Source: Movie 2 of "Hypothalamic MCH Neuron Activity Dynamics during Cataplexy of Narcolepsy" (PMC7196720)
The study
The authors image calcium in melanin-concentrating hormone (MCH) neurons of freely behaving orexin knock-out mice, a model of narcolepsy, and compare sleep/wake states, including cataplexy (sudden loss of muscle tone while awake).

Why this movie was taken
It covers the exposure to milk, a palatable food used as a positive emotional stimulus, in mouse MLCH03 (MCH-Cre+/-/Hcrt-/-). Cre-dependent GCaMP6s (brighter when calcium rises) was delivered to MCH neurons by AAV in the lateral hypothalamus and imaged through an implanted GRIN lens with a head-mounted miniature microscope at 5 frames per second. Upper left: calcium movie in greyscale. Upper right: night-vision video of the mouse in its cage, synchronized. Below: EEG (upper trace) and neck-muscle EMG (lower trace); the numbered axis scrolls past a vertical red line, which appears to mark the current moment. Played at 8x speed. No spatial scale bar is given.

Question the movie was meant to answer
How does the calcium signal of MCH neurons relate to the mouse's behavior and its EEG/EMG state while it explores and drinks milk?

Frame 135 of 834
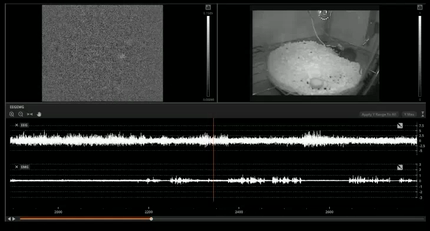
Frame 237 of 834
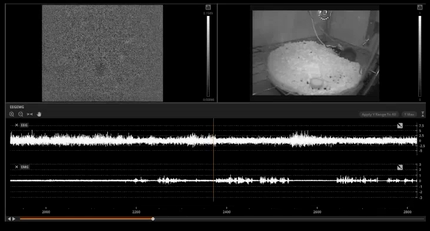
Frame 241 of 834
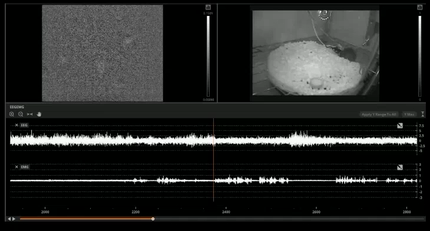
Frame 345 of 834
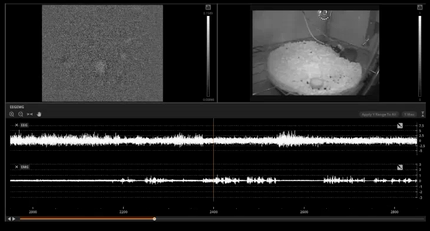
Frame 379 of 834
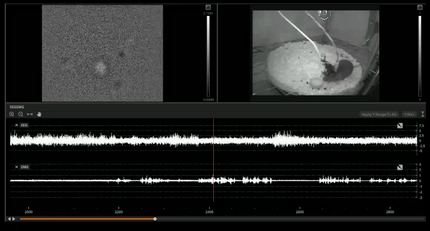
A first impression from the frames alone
MCH neurons appear to split into a rest-raised set and a waking-raised set, and the split begins at exploration, not at waking. Seen: during about 60 s of quiet rest the right-hand, upper-right and lower cells flicker while the upper and near-top cells stay silent. At waking (from about frame 253) the right-hand and lower cells still brighten at first. They turn darker than their surroundings only when the mouse walks toward the dish (about frame 379), and are mostly dark in waking afterwards, while the upper and near-top cells become active. The switch therefore seems tied to active exploration more than to the end of sleep. Inference: if the display is change from a recording average, dark cells are ones that are more active in some other state, probably rest or sleep. Local GABA input could hold them down. The right-hand cell lies next to the bright upper cell, so background subtraction adds to its darkness. The lower cell has no such neighbour.

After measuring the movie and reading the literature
Some MCH neurons dim when mouse leaves nest
In one narcoleptic mouse, three of eight measured MCH cells (a fourth less clearly) dim together within seconds of the mouse first walking out of its nest, well after it wakes, in both the milk and the predator-odour movie.

What could not be tested comes first: there is no raw fluorescence or structural image, so a change of focal depth stays open, and each movie has only one first exit from the nest, with no lasting return.

Within that limit the first reader's key point holds. In mouse MLCH03 some MCH cells change sign when the mouse leaves its nest, not when sleep ends. EEG falls and EMG rises at about frame 253, and the right and lower cells then get brighter. The mouse starts out at about frame 361. Three of eight measured spots (right, lower, top-right) and more weakly upper-right step down at 367, about 30 s after waking. The right cell falls 38 grey levels and the lower 20; cell-free spots vary by less than 3.

Movie 3 shows the same cells. The mouse stays in the nest for about 80 s after a sleep attack and walks out at 631-641; the same cells step down at 639-659. In both movies the joint fall of the three cells at exit is the strongest of the whole clip, about three times the next. Difference images show the same four sites dimming, without the bright partners of a sideways shift.

Several measurements count against the wider reading. The cells are not raised in Movie 3's sleep attack, and the right cell dips once to the after-exit level while in the nest. The lower cell does not recover when the mouse comes back near the nest. Its NREM signal is mostly a bright/dark pair, suggesting tissue displacement. The 'waking' cells are not a set: the upper cell turns on after exit in the milk movie only, and the near-top cell is active before exit and shows no rise at it. The largest cell fits neither set.

The halo of the bright upper cell is not the main cause: the right cell falls first, and falls in Movie 3 with the upper cell silent. Dark means below the recording mean. A fall in firing is inferred; GABA inhibition of MCH cells is known, but nothing here tests it.

The paper reports REM-ON-only cells that are almost never active in active waking, and Fig 2D/E plots traces that end and go below zero at about the matching times, without describing nest exit as the boundary. Neither clip contains labelled REM, so REM-ON identity is a guess. This is a finer case of a known split, in one mouse and two exits, worth testing in the authors' raw recordings by separating in-nest from out-of-nest waking.

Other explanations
1. Axial focus or tissue shift when the mouse uncurls and leaves (about 0.28). For: footprint shifts and the bright/dark pair in NREM; affected cells are small and dim; step-like and one-way in each clip. Against: large cell unaffected at 2 of 2 exits; no paired lobes (which tests sideways shift only, not depth); the right cell re-brightens to about +14 for a short time at 409-417 and partly in cataplexy while the lower cell stays dark, so the two do not move as one.
2. Halo of the bright upper cell after background filtering (about 0.05 as main cause; deepens the right cell in Movie 2). For: r = -0.64 with upper after exit. Against: right falls at 367, upper rises at 385; in Movie 3 right falls by 28 with upper silent; with |upper|<8 right is -13 and -32.
3. Bleaching or drift (<0.03): step-like; cells nearer the mean again in Movie 3.
4. Plain sleep/wake switch: against it in 2 of 2 exits; the fall is 30 s and about 83 s after waking or the end of the sleep attack.
5. The reader's two fixed opposing sets: not supported. Most cells rise together at 280-310, near-top is not tied to exit, the largest cell fits neither, the 'waking' cells are silent in Movie 3 and the 'rest' cells are not raised in the sleep attack.

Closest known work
Nearest: PMC7196720 (source, opened). Same: MCH cells split by state, and Fig 2D/E contains falling traces. New here: 3 of 8 cells fall at nest exit, not at waking, in 2 of 2 exits.
PMC8019804 (opened in passages): reviews Blanco-Centurion 2019, about 70% of MCH cells also active in exploration, 30% in REM only. Same: some cells silent in exploration; differs: no nest-exit timing.
PMC8019792 (opened in passages): reviews whether REM- and wake-active MCH cells are separate (Izawa 2019) or overlapping.
PMC11112542 (opened in passages): MCH population photometry rises at rearing, falls in grooming, licking and immobility, unchanged in locomotion; a population average could hide opposite cells.
PMC13519010 (opened in passages): single-cell imaging incl. 28 MCH cells; cells shift state category over time, which argues against fixed sets.
PMC6555780 (opened in passages): local GAD65 cells inhibit MCH cells. PMC4844703 (opened in passages): MCH bursts with novelty exploration, inhibited by stress.
The Izawa 2019 and Blanco-Centurion 2019 originals were not opened: the id tried for Izawa was not in the collection, and neither came up in searches.

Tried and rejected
Halo from the upper cell as main cause (timing and Movie 3). Sideways image shift (no paired lobes at exit); depth shift is not excluded. Global brightness change (panel mean flat at about 89.5 after frame 31). Momentary movement: after exit the cells hardly follow cage motion (right r = -0.45 and -0.01, lower 0.23 and 0.10). Simple position in cage: the lower cell stays dark when the mouse is back near the nest. Wide-disc net intensity for the top-right spot is unusable because the disc reaches the panel edge. Reading EMG directly at the red line failed; read from the scrolled trace instead. Sub-second lead or lag cannot be tested with about 1.6-s refresh.

